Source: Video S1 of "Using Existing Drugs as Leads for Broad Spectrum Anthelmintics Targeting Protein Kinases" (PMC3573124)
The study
The authors classify protein kinases of several nematode species, match them to compounds listed in DrugBank as binding related kinases, and test selected compounds on the free-living worm Caenorhabditis elegans and on parasitic nematodes.

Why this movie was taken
It is the control for the C. elegans compound videos. In the assay, about 20 first-stage (L1) larvae are placed in microtiter wells with 50 µl of nematode growth medium and 1% E. coli as food; control wells receive the solvent DMSO only. Motility is measured at 48 h, and movement and body form are checked by eye at 72 h, when worms that began as L1 are around the adult stage. The caption says only "control", so the exact time after set-up is unsure. Single panel, transmitted-light view through a microscope, with no fluorescent marker. Strain, frame interval and scale are not given.

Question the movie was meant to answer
How do C. elegans not exposed to a test compound look and move, for comparison with treated worms?

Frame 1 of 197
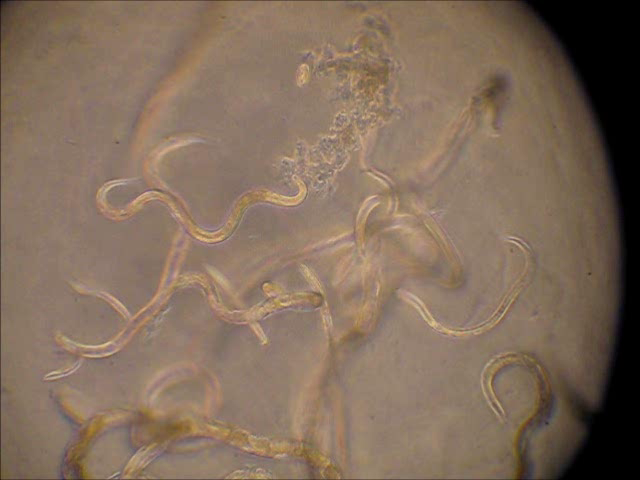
These *C. elegans* are the untreated reference for a screen asking whether kinase-targeting drugs impair worm growth or movement. Each worm is a pressurised tube in a flexible cuticle, with body-wall muscle in dorsal and ventral bands. In known *C. elegans* physiology, cholinergic motor neurons contract one side while GABAergic neurons relax the other, and alternating bends travelling along the body drive crawling or swimming. The pharynx pumps in bacteria and the intestine digests them, fuelling growth; kinases act in signalling throughout these tissues, so a drug could disturb posture, motility or development.

The population looks well fed and structurally intact: bodies are smooth and tapered, and the larger worms have dense, granular interiors, probably gut and, in the thickest, perhaps gonad. One worm holds several alternating bends, with one end at a granular clump that is probably aggregated *E. coli*, while others form single C-shaped arcs, as swimming worms do. These postures imply working muscle on both sides, but one frame cannot show movement.

Thick worms lie among much thinner ones, and a small oval beside the clump could be an egg. If so, the founders have probably matured and reproduced, fitting 72 h or later, although uneven growth could also explain the size range.

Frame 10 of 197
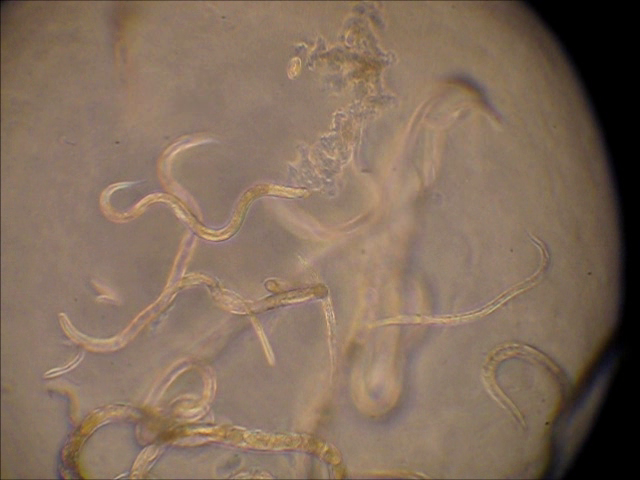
The untreated worms are actively bending, which supplies the evidence of working neuromuscular control that the first frame could not. Large worms above or below the focal plane change most, refolding from crossed lengths into a long hairpin within nine frames. The slender worm beside them flattens steadily from a U into a shallow S, so its bent side has relaxed while opposing muscle probably shortened. A small larva near the left also goes from straight to sharply folded, so the young worms move too.

Activity is uneven. The sinuous worm at the clump straightens only its hooked, blunt end and otherwise barely changes posture. That end is probably the head, since the other tapers to a fine tip; in *C. elegans*, head muscles can be steered separately from the body, so this may be foraging while dwelling on food. The thick worm at the bottom stays nearly still, so brief quiescence alone should not be read as a drug effect. The oval keeps its shape, as an egg would.

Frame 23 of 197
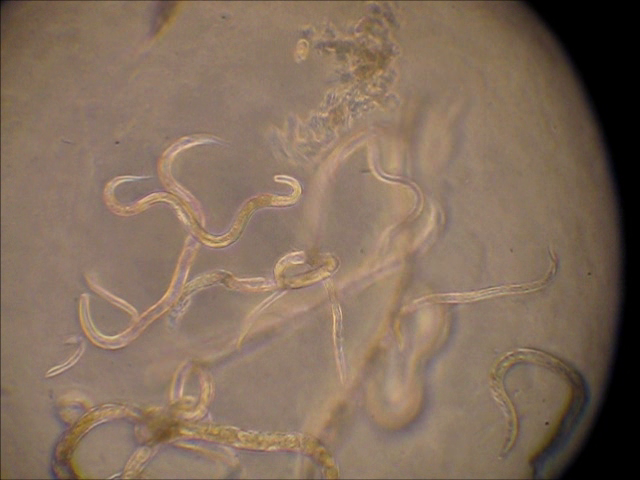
The worms are using their muscle segments independently, and the sinuous worm shows it best. Its probable head, straight at first, curls steadily into a tight hook while the rest of the body holds almost the same waves. This supports separate head steering, since in *C. elegans* head movements can be uncoupled from body undulation (PMC5780042). The clump edge has meanwhile drifted from the head, carrying the probable egg with it, so dwelling on food is now less certain; stirring by neighbours is a likely cause.

Other worms pass bends more slowly. The slender worm curls its near end down as its far curve flattens, and the arched worm at the edge reverses curvature in its free arm, consistent with alternating dorsal and ventral contraction. The folded larva straightens again, so its fold was reversible. In the central tangle, a free end flexes sharply before a closed loop forms, though overlap hides whose body it is. The large defocused worms change fastest, while the thick bottom worm still barely moves.

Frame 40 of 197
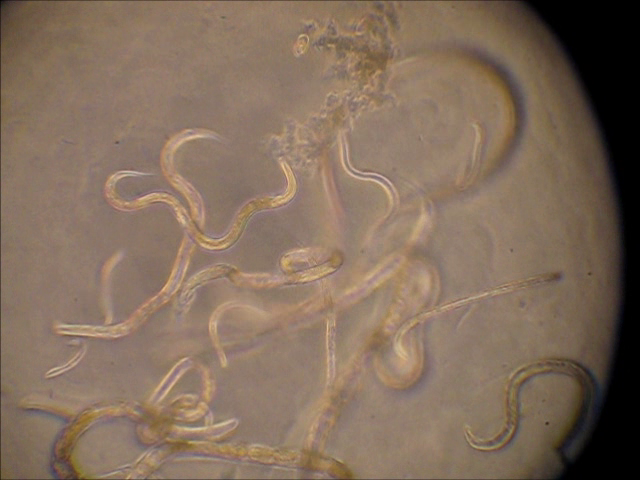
The sinuous worm is steering its head on a stationary body: the hook opens gradually until the tip reaches the clump's edge, while the waves behind it hardly change. The dorsal and ventral head muscles have probably swapped dominance, as in foraging. This makes food probing plausible again, although the contact is seen only in projection and ingestion cannot be resolved.

The small larva at left bends faster and more fully, curling tightly, opening to a C and nearly straightening within these 17 frames, with a shift in position. Nearby, the branched group's curved free end also straightens. The arched worm deepens its S and hooks its tip, probably a bend moving along its body. A second small larva comes into view beside the clump and unbends, while a large defocused worm sweeps into a broad arc.

Short larvae and large worms therefore both show reversible bending. The thick bottom worm shifts slightly with little reshaping, so neighbours may be pushing it, and the short larva at far left stays still.

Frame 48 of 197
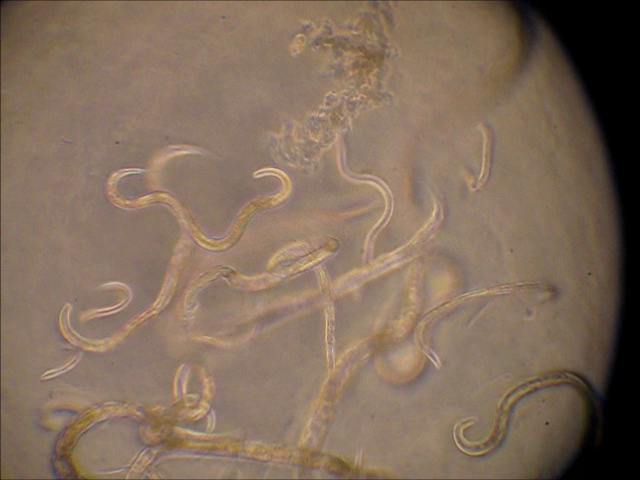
Several untreated worms now reverse their bends completely, the clearest sign yet that dorsal and ventral muscles alternate. The large defocused worm passes from a broad C through an S before its free portion swings outward toward the field's edge, consistent with a swimming stroke. A smaller arched worm near the centre likewise goes from an arch through an S to a U within about four frames. In swimming *C. elegans*, such reversals arise as motor neurons excite one side and inhibit the other, with stretch feedback helping bends spread.

The sinuous worm instead pulls its probable head away from the clump and hooks it again on an almost unchanged body, so that contact was brief and more like probing than sustained feeding. The larva at left curls tightly again, and the one beside the clump folds its lower end into a J, repeating the reversible bending seen earlier. The thick bottom worm still holds its posture, so activity remains uneven even without drug.

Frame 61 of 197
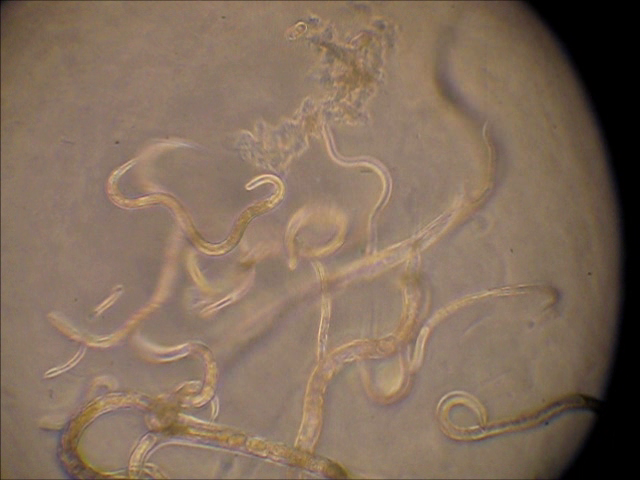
The worms now add deep coiling and uncoiling to their swimming strokes, which needs strong one-sided contraction followed by release. The worm at the right edge tightens its hooked end into a closed ring within about seven frames and holds it, while the body behind straightens, so muscle segments along one animal are again driven separately. Such a coil resembles the deep turns *C. elegans* uses to reorient, though one brief bout cannot show a turn. In the lower tangle, the closed loop opens into an arch and then an S. The central looped worm rounds its fold into a ring as it leaves the focal plane, mostly in the last four frames.

The larva at left uncurls and then looks short and straight, probably because it tilts out of plane. The sinuous worm keeps its hooked head and stationary body; the clump drifts toward it, probably stirred by swimming neighbours. The probable egg now shows a smooth, shell-like rim, strengthening that identification.

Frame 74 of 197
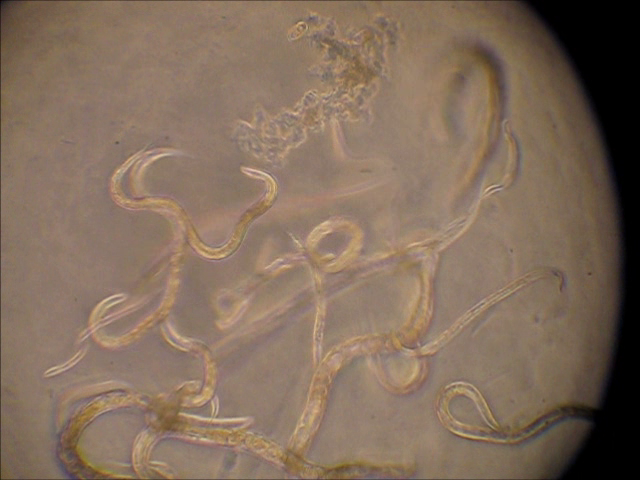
The worms differ mainly in how long they hold a contraction. The worm at the right edge relaxes its coil, its closed ring loosening into an open teardrop while the body behind stays curved, so the coil was reversible. The central worm instead tightens its coil: its blunt tip, free below the ring until about frame 68, is wrapped in by the end, so sustained one-sided muscle tone is probably still being adjusted. A large defocused worm is much faster, passing from a folded shape to a broad arc and then sweeping across the field in about seven frames. The worm at upper right reverses its stroke and hooks over its far portion, again fitting alternating dorsal and ventral contraction.

The sinuous worm opens its head hook slowly, another cycle of local head steering, while its tapered rear hook also opens a little. The thick bottom worm apparently swings one end up into view by about frame 70, so its earlier stillness was probably quiescence rather than paralysis, although overlap leaves the end's owner uncertain. The left larva's visible length roughly doubles between frames 61 and 67, before it meets its neighbour, supporting the earlier tilt reading.

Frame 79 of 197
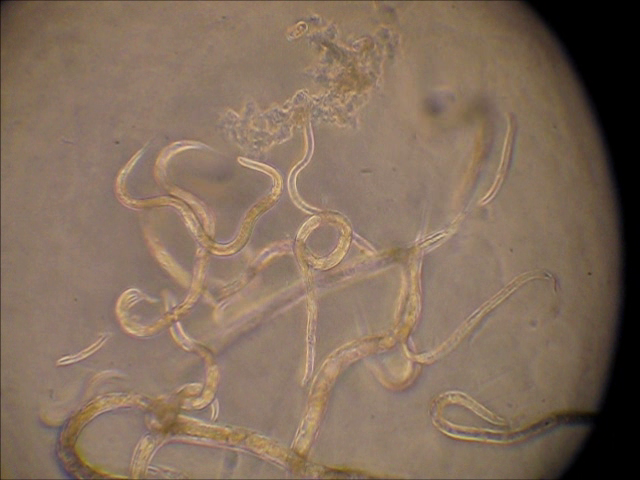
The worms keep combining held postures with fast strokes. The central worm still holds its ring, so one-sided contraction probably continues. The straight length hanging below it belongs to a separate slender worm whose other end tapers to a fine point beside the ring, so neighbouring animals hold opposite states: one strongly curled, one with balanced tone on both sides. Next to them, another slender worm comes into focus in a shallow S with one end at the food clump. A worm already lay there in earlier frames, so this is partly a focus change, and the contact is only possible probing.

The large defocused worm sweeps on, folding behind the sinuous worm within about two frames and then straightening a visible length. Next to the sinuous worm, whose body stays still, the lower curved worm tightens its end into a hook. At upper right, a short larva straightens and separates from the neighbours it overlapped.

The active left larva slides behind that hooked end and is largely hidden. The short, straight larva now lying clear is the far-left one that has barely moved so far, uncovered as its neighbour curls away.

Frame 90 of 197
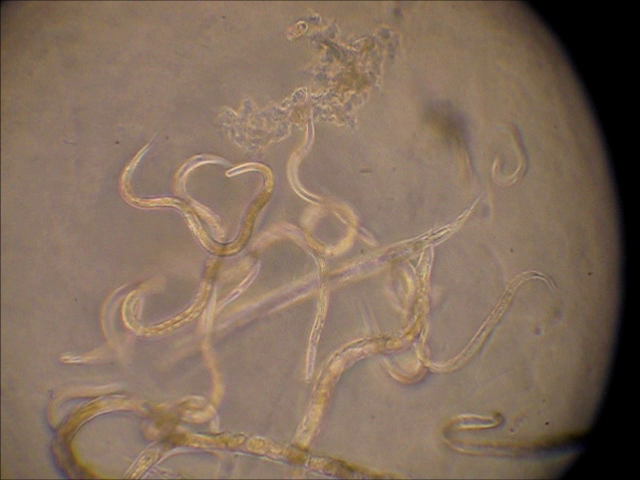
The untreated worms mainly reshape one end at a time. The sinuous worm shortens its head muscles on one side: its tip turns level by about frame 86, then hooks inward by frame 90 on a body that changes only slowly, another local steering cycle. The short upper-right larva goes from straight to a tight hook, while the lower curved worm opens its hook into a broad C by about frame 85. At the right edge, the teardrop loop flattens and its tip bends the opposite way, consistent with the two muscle sides acting in sequence along one body.

The central worm keeps its ring but not a frozen posture: its blunt tip shows inside the ring from about frame 83 and changes direction by 88, so the end of the coil is probably still steered while the rest holds its contraction. The ring then defocuses, so relaxation is not established. 

Rounded units lie in series inside the thick bottom worm. The clearest is about as large as the free oval at the clump, so they may be embryos, which would fit reproductive adulthood, though gut contents could look similar.

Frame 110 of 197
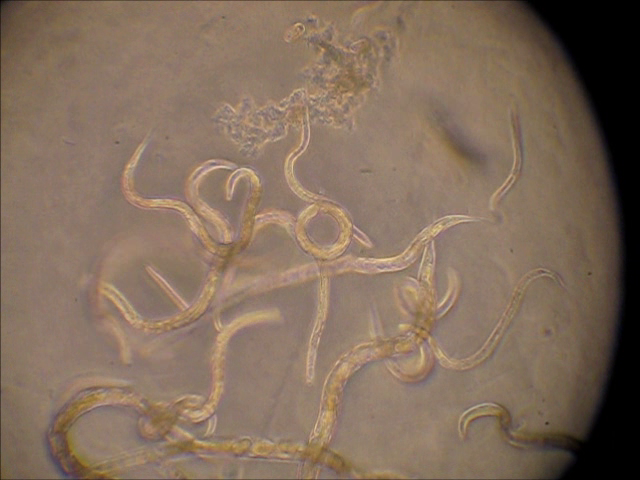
The untreated worms keep cycling the muscle of one body region while neighbouring regions stay set. The lower curved worm shows this most fully: it opens its hook by frame 93, curls it again by about 103, then reverses the tip outward by 107, so both muscle sides probably take turns at that end. The upper-right larva relaxes its hook to a J, then to a shallow S, and the worm at lower right reverses its tip into a hook. The long thick worm crossing the centre, almost straight until about frame 97, slowly bends its tapered end into an S, so straightness did not mean weak muscle.

The sinuous worm tightens its head hook mainly by frame 97, then holds it. The central ring also persists in sharp focus, so its earlier blurring was a focal change, not relaxation, fitting sustained one-sided tone. The bottom worm still rests, and its serial rounded units remain in place, consistent with embryos but not proof.

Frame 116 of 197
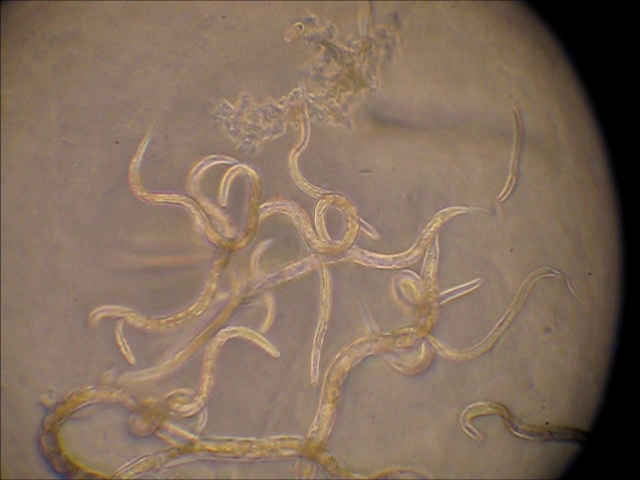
The untreated worms now pair a fast whole-body stroke with slower work at the ends. A large worm at the left end of the thick central one goes from a wide, defocused loop and a hooked tip to a nearly straight length within about four frames, mostly between frames 112 and 115. The side that was shortened must have relaxed while opposing muscle probably shortened, as in a swimming stroke. It may be the thick central worm or a separate animal lying over it; overlap and blur leave the owner of the loop uncertain. The straight larva beside it blurs and is lost as the body sweeps past, perhaps carried by the flow.

At left, a worm lowers its upturned end and hooks it downward, a full reversal along a short stretch. A small larva at right opens from a C to straight. The sinuous worm's head hook opens only slightly.

The central ring narrows to an oval while refocusing, its first clear change of outline since it closed; this may be partial release of tone, or tilt. The bottom worm's rounded units are less distinct, so embryos remain unproven.

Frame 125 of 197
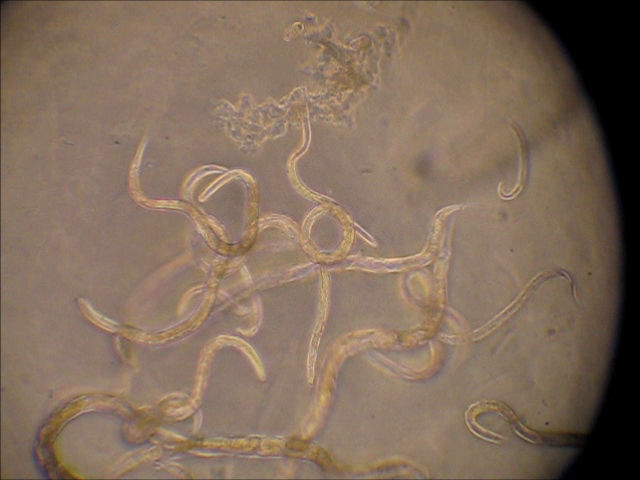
The fast and slow worms now both complete visible bending cycles. The large defocused worm returns from a nearly straight length to a wide loop: its far half sweeps down and back by about frame 121, then lies folded near the centre by 125. Coming right after its earlier loop-to-straight stroke, this fits alternating contraction of opposing muscle bands, although blur still makes the body hard to follow. A dark shadow at upper right also passes from straight to curved by frame 122, probably another worm far out of focus.

The worm at left lifts its downward hook through straight into an upturned end, undoing its previous reversal. The upper-right larva progressively curls one end into a J while the rest bends less, and a worm rising from the bottom tangle slowly tightens its free end from a broad arch into a hook. The sinuous worm opens its head hook by about 121 on an unchanged body.

The central ring is round again, so its narrowing was not lasting relaxation; tilt or a small tone change remains possible.

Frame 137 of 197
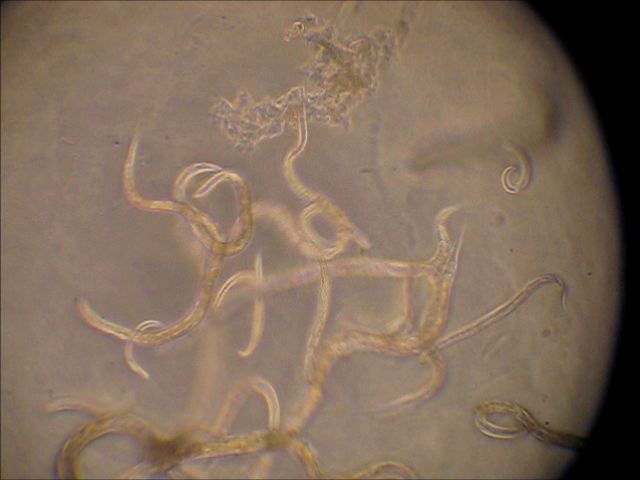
The untreated worms show two tempos of muscle use: slow, one-sided curling in some and rapid alternating strokes in others. The upper-right larva deepens its J into a tight spiral, mostly after frame 131, as muscle on the inner side of that end probably keeps shortening while the opposite side stays relaxed. The worm at the right edge again closes its hook into a narrow loop, so such coiling recurs without drug.

The large defocused worm opens a folded length into a broad arc by frame 129, then straightens it by about 135, another swimming-like stroke. The far-out-of-focus upper-right shadow straightens by 127 and looks curved again by 133, consistent with a worm beating repeatedly. A slender larva left of centre unfolds within about four frames, stays nearly straight, then hooks its lower tip.

The central ring narrows again, but several bodies blur together, so a focus change prevents reading this as relaxation. The bottom tangle also shifts late; neighbours may be pushing it.

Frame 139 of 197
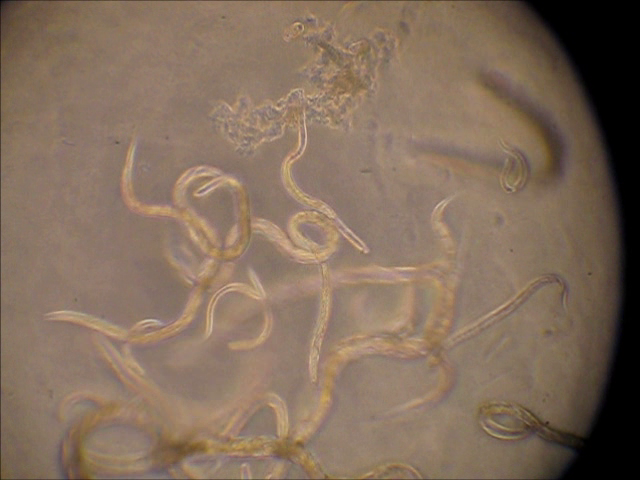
The untreated worms are in mid-stroke, with fast body bends and local end movements both visible within two frames. The slender larva left of centre turns its hooked lower tip into a C, so bending now involves much of its lower half; muscle on the inner side probably shortens while the opposite side relaxes. A large defocused worm simultaneously sweeps into a broad U below it, another swimming-like stroke. The worm at left lowers its upturned end to nearly level, beginning again the reversal it made earlier.

The upper-right larva loosens its tight spiral into an elongated hairpin, so that strong curl was probably reversible, although tilt could contribute. The far-out-of-focus worm near it reappears as a deep bend, consistent with continued beating.

The central ring comes back into focus still closed, which supports a focus change or tilt rather than lasting relaxation behind its recent narrowing. Sustained one-sided tone remains the likeliest explanation.

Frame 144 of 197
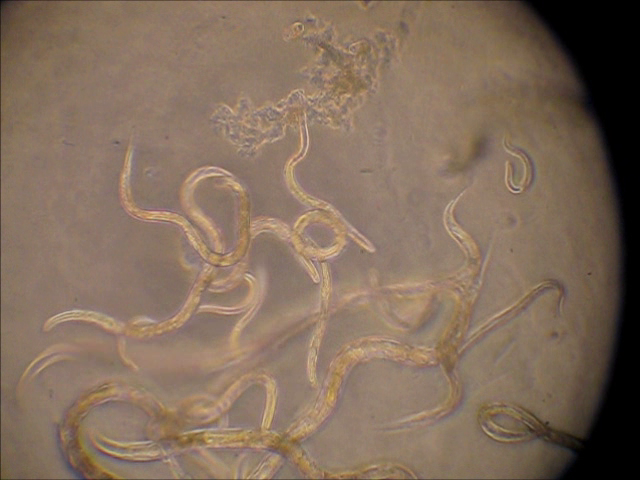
The untreated worms finish several bends begun in the last frames, so opposing muscle bands are probably taking over from one another. The large defocused worm opens its broad U to nearly straight by about frame 141, then trails into a long shallow curve with a hooked far end by 144. That is a fast recovery of a deep bend, as in swimming. The worm at left again turns its end from level to a downward hook, repeating its earlier reversal.

Left of centre, one larva unrolls its C into a shallow S while a second, lying across it, folds from an arch into a hairpin, so the two small worms bend independently. The upper-right larva keeps opening its hairpin, confirming that its tight curl was reversible.

The central worm keeps its coil but pushes its blunt tip out below the ring by frame 144, where it lay before the coil tightened. Arched body, ring and tip therefore form one animal, and the muscles of its end are active while the loop is held. The sinuous worm's hooked tip shortens and blurs, so its head is probably turning out of the focal plane.

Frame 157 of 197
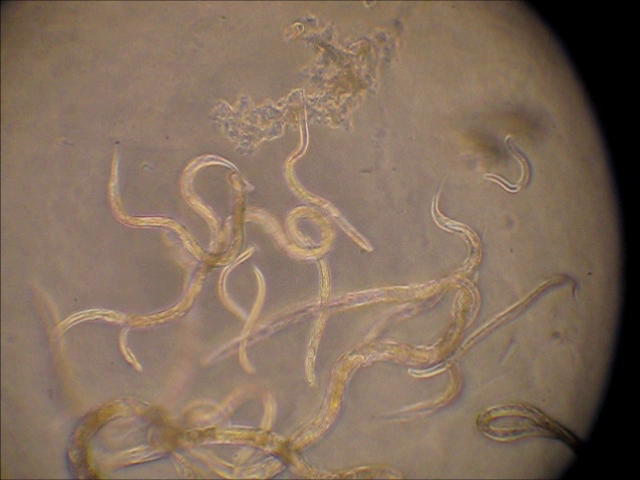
The untreated worms carry several bends through to reversal, and the two crossing larvae left of centre show how quickly opposing muscle bands can take over. One larva tightens its hairpin into a small loop by frame 148, unrolls by 151, then bows the opposite way by 157. Its partner straightens and bends again independently.

The sinuous worm begins a slower change of side. Its head, hooked inward since about frame 90, foreshortens as it turns through the depth of the fluid, and its tip reappears on the outer side of the neck by 157, so the muscles that held the hook have probably let go. The worm at left raises its end by about 151 and hooks it down again by 157, a full back-and-forth cycle. The large defocused worm goes from a broad arch to nearly straight between 148 and 151, then swings away, another swimming-like stroke. The upper-right larva opens its J mostly after 155 and turns its tip outward.

The central worm draws its blunt tip back inside the ring by about frame 155 and looks like an open spiral by 157, so its long-held coil is being adjusted rather than rigidly fixed.

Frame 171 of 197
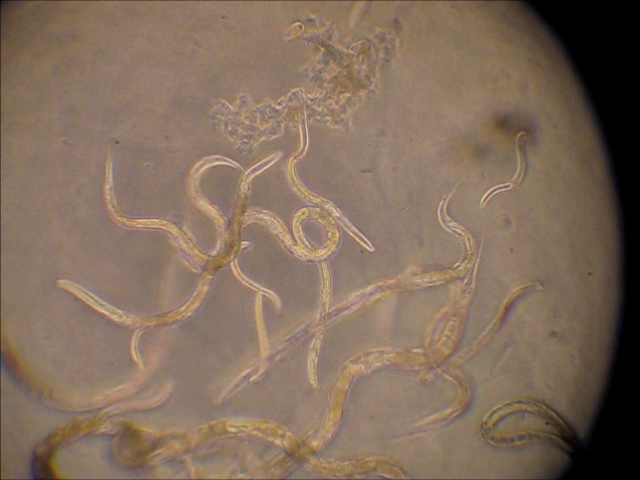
The untreated worms carry bends through to the opposite side at several speeds, so dorsal and ventral muscles are probably still trading dominance. The worm at left shows it most fully: its downward-hooked end levels by about frame 162, curls strongly upward by 164 to 169, then relaxes to nearly straight by 171. Its rear body hardly changes, so the bending is again regional.

The sinuous worm completes the release of its head hook: the short tip on the outer side of the neck lengthens and swings up, so that by 171 the head points straight outward toward the central coil. The change takes far more frames than a swimming stroke, which again separates head steering from body strokes.

The large defocused worm alternates between broad arcs and nearly straight lengths within a few frames. Below the left worm, a smaller worm appears by frame 164 bent at one end, then shows its bend at the other by 169, consistent with a wave passing along its body, though it blurs. Of the two crossing larvae, one hooks its upper end by 162 and unrolls into an S. The upper-right larva unbends mainly after 166. The coil itself persists, consistent with sustained one-sided tone.

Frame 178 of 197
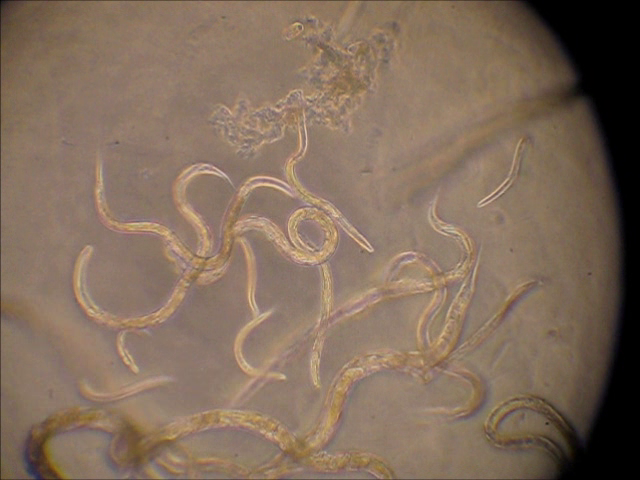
The untreated worms again hand bending from one muscle side to the other. The sinuous worm now bends its head to the side opposite its long-held hook: straight and outward at first, it arches over toward the central coil by frame 178. Opposing head muscles have therefore taken over, the clearest evidence that this slow worm uses both sides.

The small worm below the left worm shows a full reversal too: its arch flattens by about frame 177 and bows the opposite way by 178, which strengthens the earlier reading of a wave passing along its body. The left worm instead curls its nearly straight end upward into a deep C, mostly by frame 175 to 176, then holds it, so one-sided shortening is probably followed by sustained tone.

The upper crossing larva deepens its bend by 173 and then relaxes, while its nearly straight partner curls into a C by 177. The upper-right larva flattens its S, and a length rises into an arch beside the thick central worm.

The large defocused worm straightens and sweeps away toward the edge by 175. The far-out-of-focus worm near the upper-right larva extends into a long, gentle curve and holds it from 175, perhaps a pause in beating. The central coil persists.

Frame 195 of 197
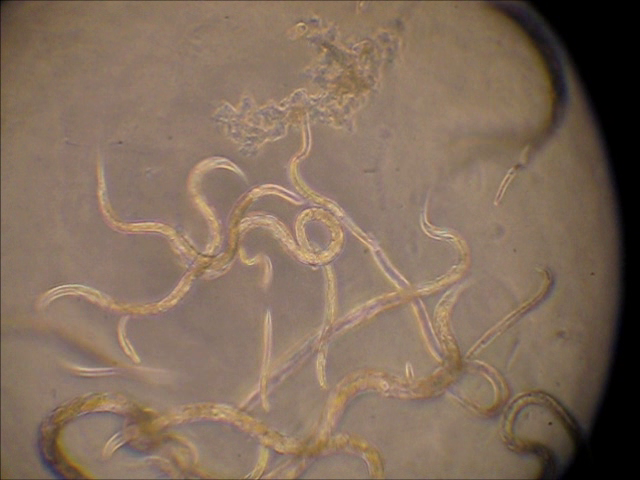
The untreated worms are still beating and reversing their bends near the end of the movie, so the far-out-of-focus worm at upper right was at most briefly paused. It folds into a tight hairpin by frame 184, bows the opposite way by 189, then curves back along the field edge by 195, fitting rapid alternation of dorsal and ventral muscle. The left worm does the same more slowly at one end: its upward C straightens by 184–187, then hooks downward by 195.

The upper crossing larva curls into a complete ring by 187, holds it to about 190, then unrolls into a kinked S, so full coiling is reversible even in small worms. Its partner passes from a C through an S to the opposite bow, then straightens. The sinuous worm deepens its new head bend into a hook by about 185, holds it, and flattens it again by 195, so the reversed side also contracts and releases.

Beside the thick central worm, an arched body flattens to nearly straight, as if one-sided tone is released. The central coil persists throughout, so prolonged coiling alone should not be scored as a drug effect.

